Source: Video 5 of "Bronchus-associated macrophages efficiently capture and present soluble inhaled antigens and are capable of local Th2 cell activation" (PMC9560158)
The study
The authors use two-photon microscopy and flow cytometry of mouse lung to compare macrophages and dendritic cells (DCs) near the bronchial airways, including how they deal with inhaled antigen and with T cells.

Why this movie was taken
To watch CD4 T cells and local myeloid cells in an allergic airway model. Ovalbumin (OVA)-specific OT-II CD4 T cells were transferred into CX3CR1-GFP x CD11c-YFP mice, which were sensitised intranasally with OVA plus low-dose LPS and challenged 9-10 days later with OVA alone. The lung was taken 4 h after challenge and a live vibratome slice was imaged. Red: OT-II T cell (tdTomato). Green: CX3CR1-GFP-bright macrophage, called a bronchus-associated macrophage (BAM) by the authors. Yellow: CD11c-YFP-bright DCs. Single panel, rendered from a 15 µm z-stack; methods give one stack every 30 s. Printed clock (hh:mm:ss) runs from 00:00:00 to 00:30:00. Scale bar 10 µm.

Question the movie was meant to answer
How do the T cell and the green and yellow cells around it behave relative to one another over time?

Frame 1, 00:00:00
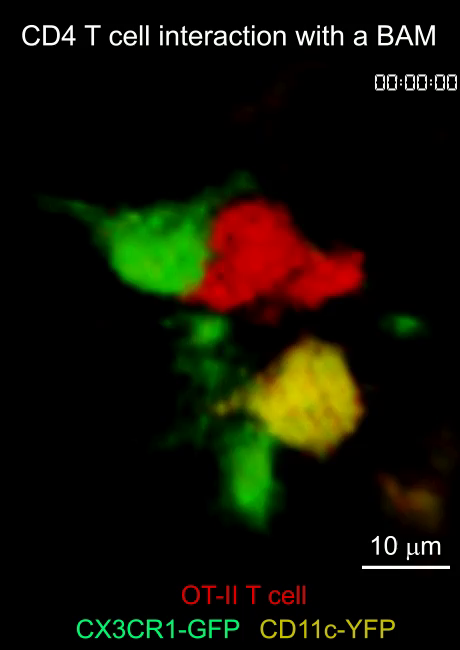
The scene is a recall response in the tissue around an allergic airway. OT-II CD4 T cells carry a receptor for an OVA peptide presented on MHC class II; primed 9-10 days earlier, those in the lung are probably effector or memory cells that need local antigen presentation to be restimulated. Four hours after inhaled OVA, two kinds of presenting cell are at hand: the CX3CR1-GFP-bright BAM, a tissue macrophage, and CD11c-YFP-bright DCs, which classically carry antigen to lymph nodes. The movie tests which partner the T cell stays with: in other tissues, antigen recognition slows T cells into contacts lasting minutes to hours, while searching cells crawl on.

At the start the T cell already lies against the BAM, its broad side fitted to the macrophage body along roughly 10 µm, with a narrower lobe pointing away. It is about 20 µm long and not rounded, so its cytoskeleton is probably active, either gripping the BAM or crawling past. The BAM extends a thin process on its far side. The DC sits a few micrometres from the T cell, its short process reaching toward other GFP-positive processes. One frame cannot show whether the contact is stable or signalling, and the projected stack could make cells at different depths seem to touch.

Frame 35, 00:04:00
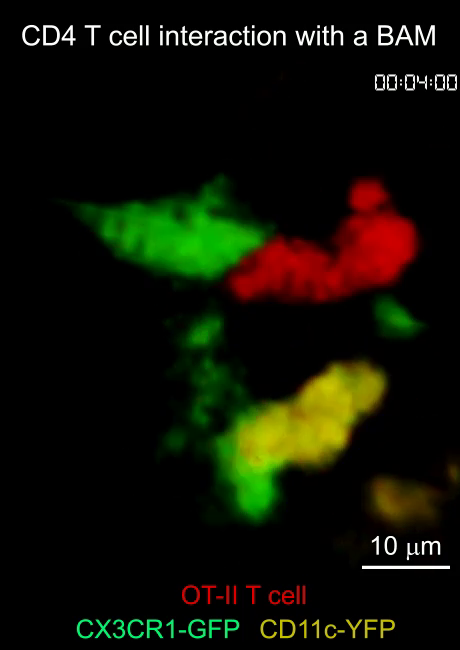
The T cell crawls over the BAM without letting go, so this is a mobile contact rather than an arrested one. Over the first 2.5 minutes it pushes a leading edge along the macrophage's underside, widening the contact to roughly 15-20 µm. It then reverses: by 3:30 it has gathered into a compact body standing against the BAM's blunt end, and by 4 min most of that body has lunged outward, with a rounded protrusion at the far end, leaving only a narrow tip attached. The attached end withdraws about 17 µm in 1.5 min, or roughly 11 µm/min, as fast as a freely crawling T cell, so actomyosin is clearly active while adhesion, probably integrin-based, holds the tip.

The BAM remodels too, flattening over the T cell, turning blunt at 3:30 and then tapering toward the attached tip, either reaching after it or being pulled. The DC keeps reshaping in place; it briefly points a short process at the T cell around 2-2.5 min but makes no visible contact. Such scanning could occur with or without OVA recognition; signalling is not reported here.

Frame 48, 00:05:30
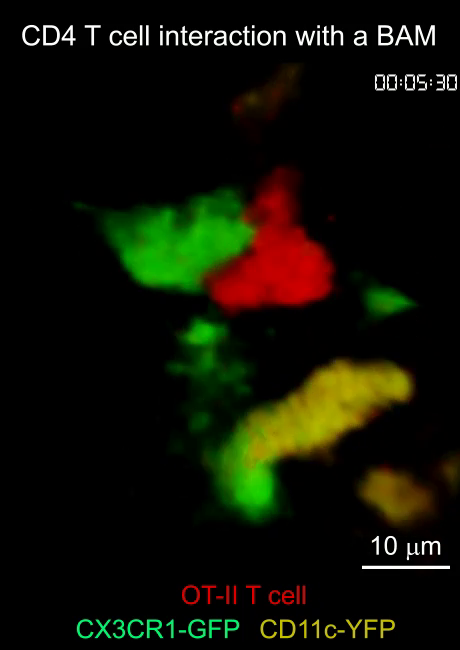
The T cell does not leave: it re-engages the BAM and gathers itself back onto it. By 4:30 the attached end has broadened from a tip into a lobe climbing the macrophage's blunt edge, while the far lobe hangs on a thinning neck that is barely visible at 5:00. By 5:30 the far lobe is gone and the near body is bulkier, about 15 µm across, clasping the BAM between two arms over roughly 10 µm.

The simplest reading is that the anchored T cell spread by actin-driven protrusion and reeled in its outlying lobe by myosin contraction. But that means over 10 µm within 30 s, so the lobe could instead be a second T cell that left the imaged depth, which would undercut my earlier "swung away" reading.

The BAM loses its taper and rounds into the clasp, as if tension were released. The DC balls up one end, then stretches out again, still without touching the T cell. Persistent re-engagement fits antigen recognition, but adhesion alone could produce it.

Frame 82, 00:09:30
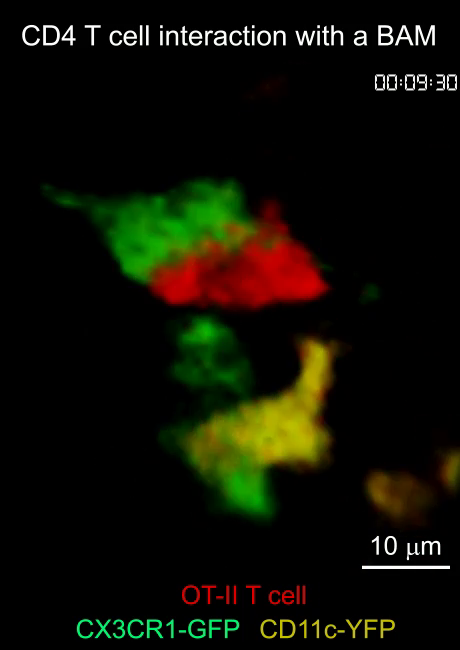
The T cell now holds its place while shifting its grip, sliding along the BAM instead of leaving it. A point pushed away from the BAM at 6:00 is withdrawn by 6:30, while the arm beneath the macrophage advances about 6 µm overall. The upper arm pulses: it swells into a rounded lobe at 7:30, shrinks to a stub by 8:30, swells again at 9:00 and is nearly gone at 9:30. By then the T cell lies about 20 µm long under the BAM, with a contact of roughly 15 µm. Actin protrusion probably extends the favoured side while myosin retracts the others. Seeing an attached lobe reeled in makes my earlier single-cell reading more plausible, without proving it.

The BAM appears to reach past the T cell as well. From 7:00 to 8:30 a thin, broken GFP-positive strand lines up from its near shoulder, along the T cell's upper edge, to beyond the T cell's free tip, strongest at 7:30 and faint again by 9:00. It is probably a BAM process, though another cell's is possible. The BAM also lengthens its opposite process. Mixed signal at the border by 9:30 could be interdigitation or overlap in depth.

The DC draws in its extended end and sends a slender process toward the T cell, stopping about 5 µm short. Nearly ten minutes of contact favours retention at the BAM, by antigen recognition or adhesion alone.

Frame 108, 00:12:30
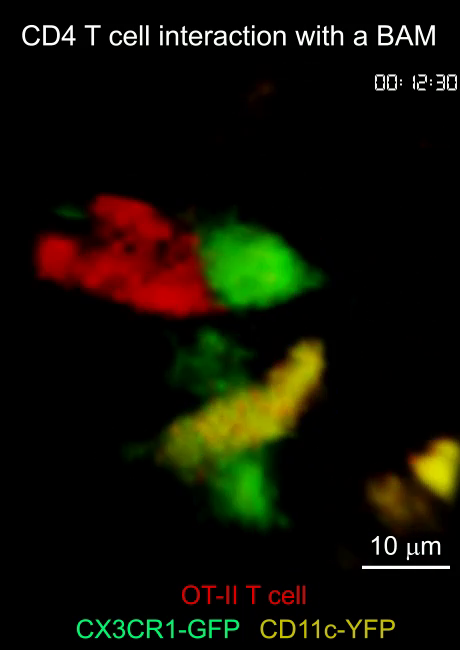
The T cell and BAM trade sides without separating, so the contact survives a large rearrangement of both partners. At 10:00 the T cell slides about 5 µm along the BAM, while the BAM thins over it and stretches a broad arm along the line the faint strand took at 7:00-8:30. By 11:00 the BAM has gathered into a compact, brighter body at the T cell's opposite end, and the T cell extends the other way. Their bodies shift by roughly 10 µm, passing each other fastest between 10:30 and 11:00, while a neighbouring GFP-positive cell stays within 1-2 µm, so tissue drift is not the cause. The macrophage probably flows along a process it had already laid past the T cell as the T cell crawls beneath it, though rotation in depth could add to the apparent swap.

From 11:30 the pair settles against a straighter border about 10 µm long, while the T cell pushes out two lobes at its free end. One anchored face and a motile far side would suit a synapse-like contact, but polarised signalling is not shown. The mixed border signal peaks as the cells pass and has mostly cleared, favouring overlap or interdigitation; cytosolic proteins, GFP-tagged or dye-like, barely transfer with nibbled membrane (PMC2806835), so small transfers could go unseen.

The DC sends a thin process to a small GFP-positive spot beside the BAM at 10:30-11:30, withdraws it and elongates, without touching the T cell.

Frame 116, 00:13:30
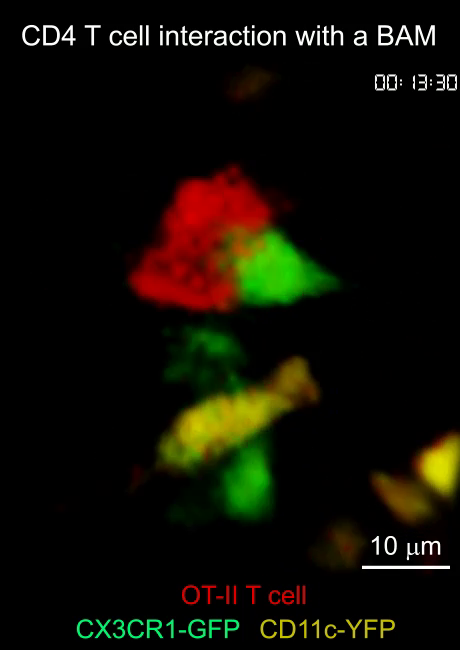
The T cell pulls its free end in toward the anchored contact and spreads around the BAM, so it again invests in the interface instead of crawling away. Its two outlying lobes collapse first, with the far edge retreating about 9 µm by 13:00 and only a micrometre or so more by 13:30. The cell shortens from roughly 22 to 17 µm along its axis but broadens, and an upper lobe advances over the macrophage's shoulder by 13:30. Myosin contraction at the free end, paired with actin protrusion beside the contact, would explain this; retraction out of the imaged depth could contribute, because the collapsing end looks thin and patchy at 13:00.

The BAM raises a thin flap along the T cell at 13:00, then loses it as the T cell's lobe occupies that side, leaving a compact wedge with a pointed far process. Mixed border signal returns at 13:30; its coming and going further favours overlap or interdigitation over membrane transfer.

The DC stretches at both ends at 13:00, then shortens by 13:30, its end nearest the pair drawing back and dimming, so it still makes no T cell contact. Retention at the BAM continues, although antigen recognition remains unproven.

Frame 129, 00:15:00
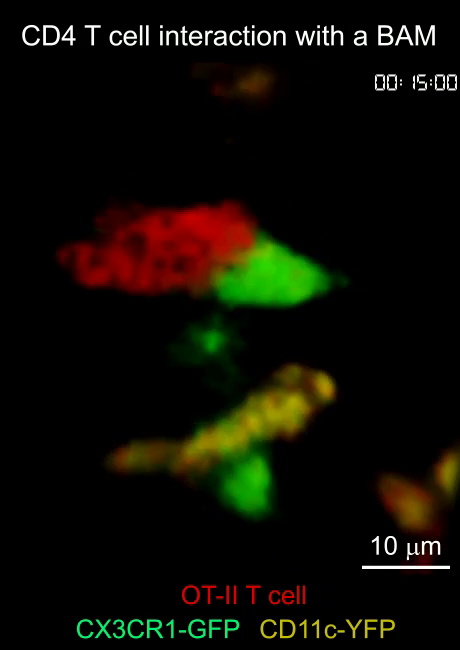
The T cell ends its embrace of the BAM and stretches away again, yet keeps its anchor, so gripping and pulling back now look like repeated phases of one contact. At 14:00 its lower arm still advances along the macrophage. By 14:30 its upper lobe drapes over the BAM while a thinner free end starts outward. By 15:00 that lobe has flattened and the free end lies about 8 µm farther out, mostly gained in the last 30 s. The cell is now roughly 23 µm long on a contact of about 8-10 µm. Actin probably drives the free end while adhesion holds the other; antigen recognition is still not shown.

The BAM, partly covered at 14:00-14:30, re-emerges as a smooth wedge. Mixed signal peaks with the embrace and largely clears afterward, again suggesting overlap.

The DC first shifts about 6 µm away from the pair's side, then swings its bulk back by 15:00, but with the T cell now stretched the other way they remain over 10 µm apart.

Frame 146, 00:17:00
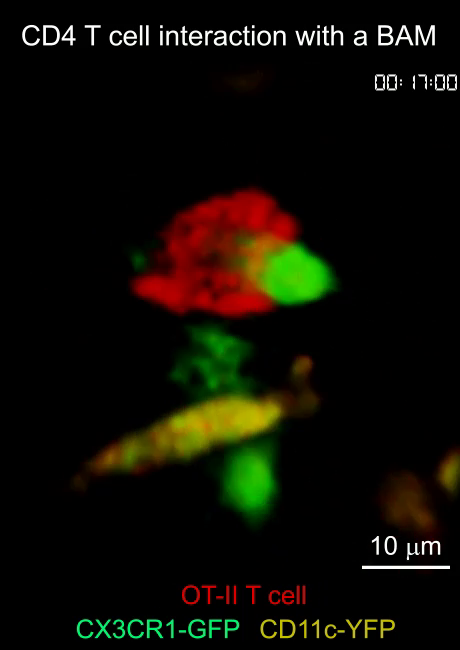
The T cell switches back from stretching to gripping, drawing its free end in and wrapping the BAM again, so the anchor has survived another cycle. The far end retreats about 5 µm in the first 30 s and a few more by 16:30, while the cell deepens from about 10 to 15 µm and sends arms along both sides of the macrophage. Myosin contraction at the back and actin spreading at the contact would explain this, as at 13:30.

The BAM rounds up its bright body and, from 16:30, appears to push a blunt protrusion into the hollow between the arms. Mixed signal deepens there, suggesting interdigitation or overlap in depth. A faint GFP spot beyond the T cell could be a BAM process passing beneath it, or another cell's.

A neighbouring GFP-positive cell spreads a branched web between T cell and DC, or moves into the imaged depth. The DC bunches, then elongates, raising a thin hooked process that stops about 6 µm short of the BAM. T cell retention remains selective for the BAM here; antigen signalling is still unreported.

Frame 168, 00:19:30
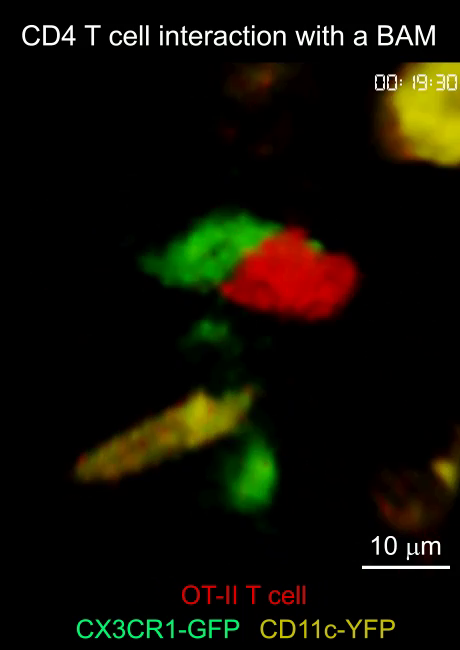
The T cell and BAM trade sides again without parting, so whatever joins them tolerates a second full reversal. The BAM first pushes deeper between the T cell's arms, with mixed signal peaking around 18:00-18:30. The T cell then crawls across the macrophage, so that at 19:00 less than half of the GFP seen at 18:00 is visible, mainly along a rim. By 19:30 it has gathered beyond as a compact body about 16 µm long. The BAM reappears behind it, spread and dimmer, along an oblique border of roughly 10 µm. Actin-driven advance and rear contraction by the T cell probably combine with BAM flow past it, though rotation in depth could exaggerate the swap. GFP re-emerges where the faint spot lay at 17:00, supporting a BAM process spanning the T cell. The visible GFP recovers as mixed signal clears, as expected if the T cell had simply covered the BAM.

The DC extends its process until 18:00, then withdraws it without making contact, while the neighbouring GFP-positive web shrinks. A large CD11c-YFP-bright cell moves in from the edge of the imaged area, where only a sliver showed at 19:00, and is still over 10 µm away. It is more likely a second DC than an alveolar macrophage, which in other lungs stays in the alveolar lumen apart from other phagocytes (PMC5964136).

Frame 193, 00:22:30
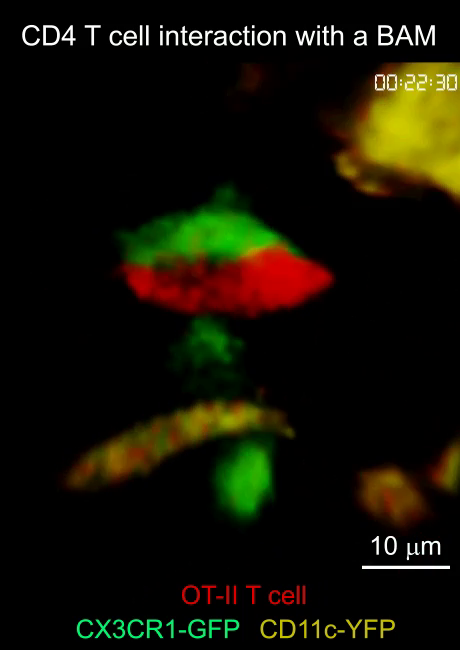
The T cell stops trading sides and spreads along the BAM, converting a compact grip into a contact as broad as its widest earlier ones. Until 21:00 it explores in two directions, creeping an arm beneath the macrophage while its free end forks. At 21:30 one fork lifts 3-4 µm above the cell body as a hook toward the large YFP-bright cell, stops about 9 µm short of it and is gone 30 s later. As the hook goes, the arm under the BAM lunges forward about 6 µm. By 22:30 the T cell is a spindle about 25 µm long on a border of about 20 µm, matching the spread at 2:00-2:30. Its dimmer part under the BAM is probably a thin, actin-driven sheet, or lies partly behind the macrophage, with myosin retracting the competing protrusion. Probing away yet returning supports retention, though not specifically antigen signalling.

The BAM spreads into a matching dome and lengthens along the T cell, so both partners appear to widen the contact. The DC becomes a slender arch about 10 µm away. The YFP-bright cell puts out spikes and ruffles and is clearly motile, but touches neither partner.

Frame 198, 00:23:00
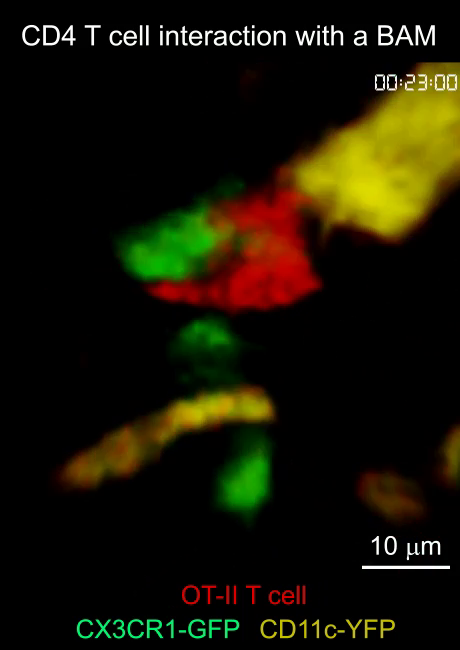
The T cell now meets a second possible partner: it and the large YFP-bright cell close the gap from both sides, giving the first apparent touch between the T cell and any YFP-bright cell. Within 30 s the T cell raises a lobe about 8-9 µm beside and partly over the BAM, while the YFP-bright cell swings its bulk toward the pair and advances its front about 5 µm. They meet at a narrow tip a few micrometres wide, which could still be overlap in depth. Rapid actin protrusion probably drives both, but whether either senses the other or they collide by chance is unclear.

The T cell does not trade one partner for the other. Its lower arm draws back only 2-3 µm and still underlies the BAM, which is now gathered into a compact body between arm and lobe. Mixed signal where the BAM's other half lay suggests that the T cell covers it. The arched DC shortens slightly, still apart.

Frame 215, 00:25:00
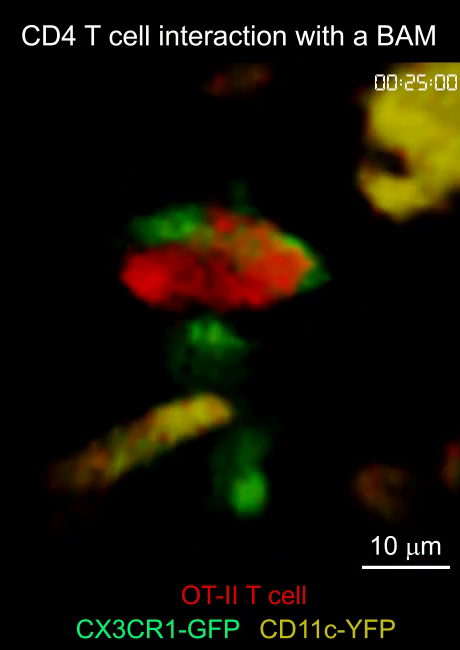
The T cell has a brief encounter with the YFP-bright cell but keeps its attachment to the BAM, the clearest contrast yet between the two partners. The first touch breaks by 23:30, leaving a gap of a few micrometres as the T cell sends out a thin finger of about 5 µm. At 24:00 the YFP-bright cell surges back and abuts the T cell along roughly 9 µm. By 24:30 it holds on only by a narrower foot, and at 25:00 its front is about 9 µm away. Its own rapid protrusion and retraction seem to make and break this contact. Contact this short could be probing or collision, and overlap in depth remains possible.

Meanwhile the T cell's lobe flattens and its other end fills out beneath the BAM, making a spindle about 22 µm long. GFP emerges at its far tip from 24:30 and borders both ends by 25:00, so the BAM probably extends across the T cell in depth, widening their contact. The arched DC extends a short process, withdraws it and shortens, still apart. Retention favours the BAM, but antigen signalling remains unreported.

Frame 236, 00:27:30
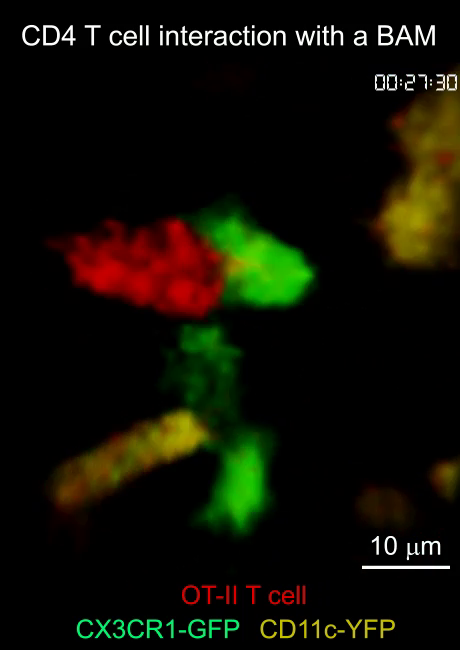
The T cell and BAM trade sides a third time without parting, so the exchange is a recurring habit of this pair rather than an accident. Between 25:00 and 26:00 the BAM's clear GFP drains from one end of the T cell and brightens at the other, where only a pointed tip showed before; by 26:30 a thin strip along the T cell's edge is all that trails behind. Visible GFP nearly doubles as the T cell uncovers it. The T cell's end over the BAM barely moves at first, then retreats about 5 µm between 25:30 and 26:00 and a similar distance more slowly afterward. The BAM's tip stays almost in place, so it probably flowed along a process already spanning the T cell, as at 10:00-11:00. Mixed signal clears as they lie side by side, again favouring overlap, with a small patch returning at 27:30.

The T cell's free end extends, draws back and broadens, then tapers to a point about 6 µm farther out. Actin protrusion there and myosin contraction at the BAM side probably drive this, while adhesion preserves a border of roughly 10 µm.

The YFP-bright cell keeps ruffling without renewing contact, and dims by 27:30, perhaps leaving the imaged depth. The slender DC straightens against the neighbouring GFP-positive cell, still apart from the T cell. Prolonged retention remains compatible with antigen recognition or adhesion alone.

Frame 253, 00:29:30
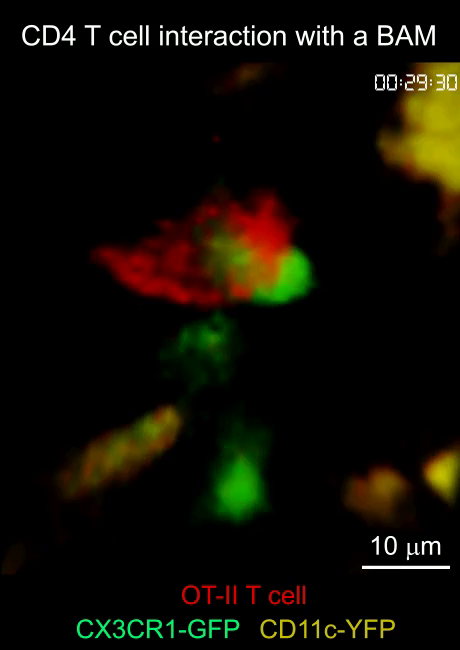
The T cell climbs back onto the BAM, so the edge contact of 27:30 was another pause rather than the start of release. The border still looks simple at 28:00. Within the next 30 s the T cell pushes a lobe about 5 µm across the BAM, and only then, by 29:00, does its free end draw in by a similar distance. Front-first, rear-second movement is how a crawling T cell advances, probably with actin driving the lobe and myosin pulling up the rear. By 29:30 the lobe rises past the BAM's shoulder, and the free end has crept out slightly again.

The BAM's far edge hardly moves while its near half becomes covered, so this time the T cell does most of the moving. Mixed signal returns with the climb, again fitting overlap.

The YFP-bright cell backs away, then brightens and extends a blunt process, still over 10 µm from the T cell; it has not left the imaged depth. The DC shortens away from its GFP-positive neighbour. Repeated return to the BAM still does not prove antigen recognition.

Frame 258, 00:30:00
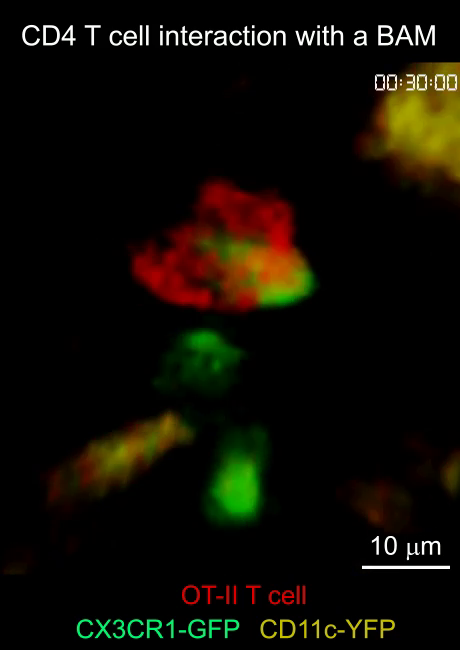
The T cell completes its climb by pulling up its rear, so the movie ends with it wrapped around the BAM rather than leaving. Its free end retreats about 4 µm in 30 s, shortening the cell from roughly 23 to 20 µm, while the lobe above the macrophage broadens. This again fits myosin contraction at the rear following actin-driven advance. The BAM's outer edge stays put, but mixed signal spreads across its body and leaves only a rim of clear GFP, so the T cell probably covers or interdigitates with it.

The YFP-bright cell advances a blunt edge about 2 µm but remains more than 10 µm away, and the slender DC stays apart.

Over 30 minutes, the T cell kept apparent contact with one BAM while constantly reshaping and three times trading sides with it, and touched a YFP-bright cell only briefly. This dynamic retention is compatible with local antigen presentation, but one pair, with no signalling readout or no-OVA comparison, cannot separate recognition from adhesion.

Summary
An effector or memory CD4 T cell in tissue needs a local cell presenting its antigen to be restimulated. Here one OT-II T cell kept apparent contact with one BAM for the full 30 minutes, but as a mobile contact rather than an arrested one. The T cell repeatedly stretched away, on a narrow tip at about 4:00 and on a border of about 10 µm at 15:00 and 27:30, then drew itself back and wrapped the macrophage (5:30, 13:30, 17:00, 30:00). Actin protrusion, myosin contraction and integrin adhesion probably drive these cycles. The BAM remodelled too: the partners traded sides three times, around 11:00, by 19:30 and between 25:00 and 26:00, and they spread into borders of about 20 µm at 2:00-2:30 and 22:30. The nearby CD11c-YFP-bright DC kept changing shape without visibly touching the T cell. A larger YFP-bright cell, probably another DC, crawled in from the edge of the imaged area, touched the T cell at 23:00 and 24:00-24:30, then withdrew by 25:00. The T cell stayed with the BAM.

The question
The movie answers this partly. It clearly shows sustained, continually reshaped association of the T cell with one BAM, against no visible contact with the slender DC and only brief contact with the larger YFP-bright cell. The frames at 0:00, 12:30, 19:30 and 27:00 show the pair on alternating sides of each other; 23:00-25:00 shows the brief encounter ending while the BAM contact persists. It does not show why the T cell stays. One T cell, without a signalling readout or no-OVA control, cannot separate antigen recognition from adhesion or confinement, or establish a general preference. Projection may exaggerate contact. The 4:00-5:30 swing could involve a second T cell: visible T cell area hardly changed as the far lobe formed, which favours one cell, but fell by about a fifth when it vanished.

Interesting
1. The T cell moves while attached, resembling the mobile synapses ("kinapses") described elsewhere; on artificial stimulatory surfaces, human CD4 T cells spend most of their time in that mode, and for CD8 T cells lasting interactions do not require a stable synapse (PMC5775504). It may sample antigen over a large macrophage surface. I am confident of the movement, not of signalling. Calcium or NFAT reporters, with MHC II or integrin (LFA-1) blockade and a no-OVA challenge, would test this.

2. The BAM's visible body shifts about 10 µm along the T cell at each exchange, and thin GFP-positive processes or tips appear on the far side beforehand. In the authors' naive-lung movie (Video 7) BAM bodies mostly hold their positions while DCs move, so the shifting here is notable. The BAM could be flowing along processes it has already laid, being pulled by T cell traction, or rotating with the T cell in depth. Reshaping is clear; who drives it is not. Membrane and actin reporters in BAMs, compared with BAMs lacking a T cell, could tell, ideally in full 3D.

3. Mixed T cell and BAM signal rises as the cells pass or embrace and usually clears on separation (10:00-12:30, 17:00-19:30, 25:00-27:00), while visible GFP falls and recovers. I favour overlap or interdigitation. Membrane transfer (trogocytosis) remains possible but would be poorly reported here, since cytosolic proteins did not detectably transfer to T cells in other work (PMC2806835). Unprojected stacks or electron microscopy would resolve the interface; flow cytometry of separated cells for transferred membrane proteins would test transfer.

